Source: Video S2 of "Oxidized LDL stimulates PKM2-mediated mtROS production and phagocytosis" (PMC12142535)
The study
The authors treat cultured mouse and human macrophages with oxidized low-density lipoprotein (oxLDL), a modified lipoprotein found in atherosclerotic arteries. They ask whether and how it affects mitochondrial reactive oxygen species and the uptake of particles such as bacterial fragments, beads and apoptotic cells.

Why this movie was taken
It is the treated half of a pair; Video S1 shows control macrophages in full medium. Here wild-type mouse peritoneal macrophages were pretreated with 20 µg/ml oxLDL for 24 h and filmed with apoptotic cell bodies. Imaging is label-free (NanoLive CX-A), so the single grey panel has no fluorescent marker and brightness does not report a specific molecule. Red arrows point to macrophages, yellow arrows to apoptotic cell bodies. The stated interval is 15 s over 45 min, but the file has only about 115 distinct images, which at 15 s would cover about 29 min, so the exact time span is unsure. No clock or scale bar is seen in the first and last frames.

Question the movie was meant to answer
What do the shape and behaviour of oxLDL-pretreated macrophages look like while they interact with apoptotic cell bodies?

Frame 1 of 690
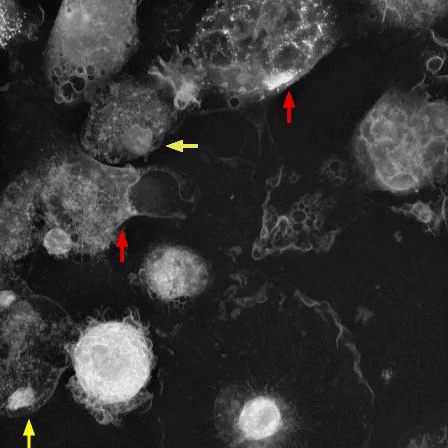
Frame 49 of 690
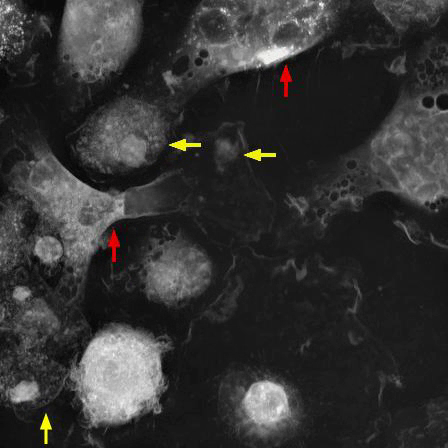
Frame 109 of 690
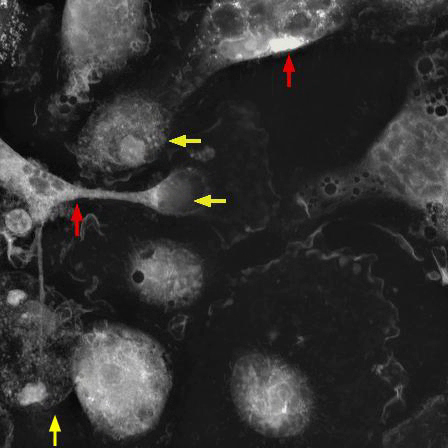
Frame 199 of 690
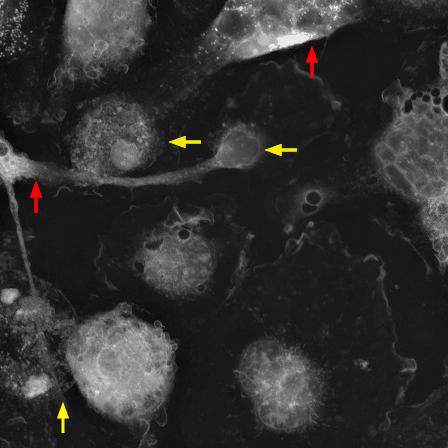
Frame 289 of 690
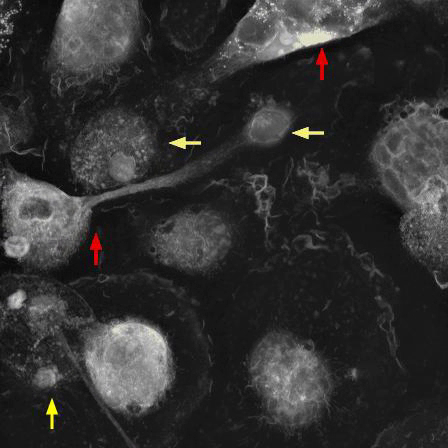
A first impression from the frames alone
The leading compartment shrinks and turns from darker than cytoplasm to as dense or denser after the body enters its outline. Seen: the compartment is broad and low-index in frames 1-109. It gains a complete rim by about 199-235. By 313-411 it is clearly smaller and brighter, with a bright crescent or edge inside, and later it stretches and dims again. Earlier notes followed its position and rim but not this combined loss of size and gain in density. Inference: water loss from a closed vacuole would do this, as macropinosomes and phagosomes shrink by ion and water efflux. So would compaction of a nucleus when the surrounding lamella loses spread area. The first reading would mean the body was internalized and the vacuole is resolving while parked at the front; the second would mean the arrow marks a nucleus. A change of focal plane could explain part of it.

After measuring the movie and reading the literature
Marked "apoptotic body" shrinks and brightens; identity unclear
In one film of a fat-loaded macrophage, the round compartment labelled as a dead-cell fragment loses about a third of its outline and grows brighter, but it was there and brightening before the fragment arrived, and the film cannot say whether it is a nucleus or a vacuole.

The tests that would name this compartment, a nuclear dye, a membrane or pH marker and the 3D stack, are not available, and the substitute I could run did not support my preferred reading. In 0 of 2 control nuclei did a smaller outline clearly go with a brighter interior. What follows concerns one compartment in one cell.

The compartment sits at the front of an oxLDL-treated macrophage and carries an apoptotic-body arrow. It does shrink and brighten. From frame 109 to 411 its outlined area falls by 35% while grey rises from 70 to 94 over a flat background. An automatic edge agrees: mean radius falls from 22 to 16 px and central grey rises from 71 to 105. A reference cell does not follow. Area times excess grey stays roughly level, as if the same material occupied a smaller outline.

The first reader's timing needs correction. Before frame 109 no closed outline can be measured. Grey in the rear half rises from 44.5 to 71.8 before the body arrives at about 61-67, peaks at 96, then returns to about 71 by 115-121. Entry of the body therefore did not start the brightening. The brightest stage, 313-343, begins and ends abruptly with loss of the rim, and is probably a local height or focus change. The apparent match with cytoplasm partly reflects a thinning tether.

I still lean towards a nucleus, but only at about 45%. It was present from the start, has a smooth closed rim with granules outside it, and is about nuclear in size. Nuclei are less dense than cytoplasm and follow cell shape. Several results oppose this. A mottled oval may be the macrophage's own nucleus. Rounding at constant volume would not raise true index. The compartment's integrated signal rises by about 22 thousand between frames 55 and 109, close to the 19-21 thousand carried by the incoming body, although the early outline is open.

That last result keeps a resolving vacuole possible, about 25%. Macrophage macropinosomes do shrink and concentrate their contents. I withdraw my earlier argument that a swallowed body should be much brighter, because this incoming body is itself dim.

The passages and figures opened in the paper do not report the change. Seen here are outline, grey level and order of events; identity and mechanism are untested. The modest lesson is that the yellow arrow on this compartment should not be taken as proof of uptake.

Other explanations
1. Closed vacuole or efferosome losing water (about 25%). For: body moves onto it at 61-91; integrated signal rises by about the body's amount, then stays roughly flat while area falls. Against: compartment and brightening precede the body; the rear disc returns to its pre-contact grey by 115-121, as if the body passed over or left that part. I withdraw the argument that engulfed bodies should be much brighter: S1 ones are 215-242, but this body is itself dim (95th percentile 82-86).
2. Organelle-poor leading cytoplasm or neck of a thin sheet (about 15%). For: open trapezoid at 19-67; another process has a smooth dim tip at 673-689 with no marked body. Against: closed rim at 217-301 and 355-391.
3. Height or focus change alone (about 10%). For: 313-343 step. Against: gradual trend on both sides of it.
4. Separate small or dying cell on the tether (about 5%). For: tether fades to 35-50. Against: joined to the macrophage from frame 1.

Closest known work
PMC8730821 (opened passages), nearest: nuclei flatten and round with cell boundaries, mostly at constant volume. Differs: fibroblasts, no index. PMC7732746 (opened passages): nucleoplasm less dense than cytoplasm in HeLa and RPE cells; no such time course. PMC9203271 (opened passages): macrophage macropinosomes shrink to roughly 20% of volume from 5 to 15 min after M-CSF and concentrate dextran; verified vacuoles, no apoptotic body. PMC12356907 and PMC9184625: abstracts only. Left as new: at most one label-free example in an oxLDL-treated macrophage, of unproven identity.

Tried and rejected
Global gain or drift rejected by reference cells. Size in frames 1-55: unusable, outline open. Excess x r^2 nearly flat and excess x r^3 falling from 514 to 333 thousand cannot separate water loss from rounding without knowing slice or projection. Control-nucleus size against grey: 0 of 2 clear, detector weak. Brightness of engulfed bodies as an argument against a phagosome: withdrawn. First correlation was NaN from one image without a valid edge; rerun. Literature on label-free efferosome shrinkage or macrophage nuclei: no direct match.

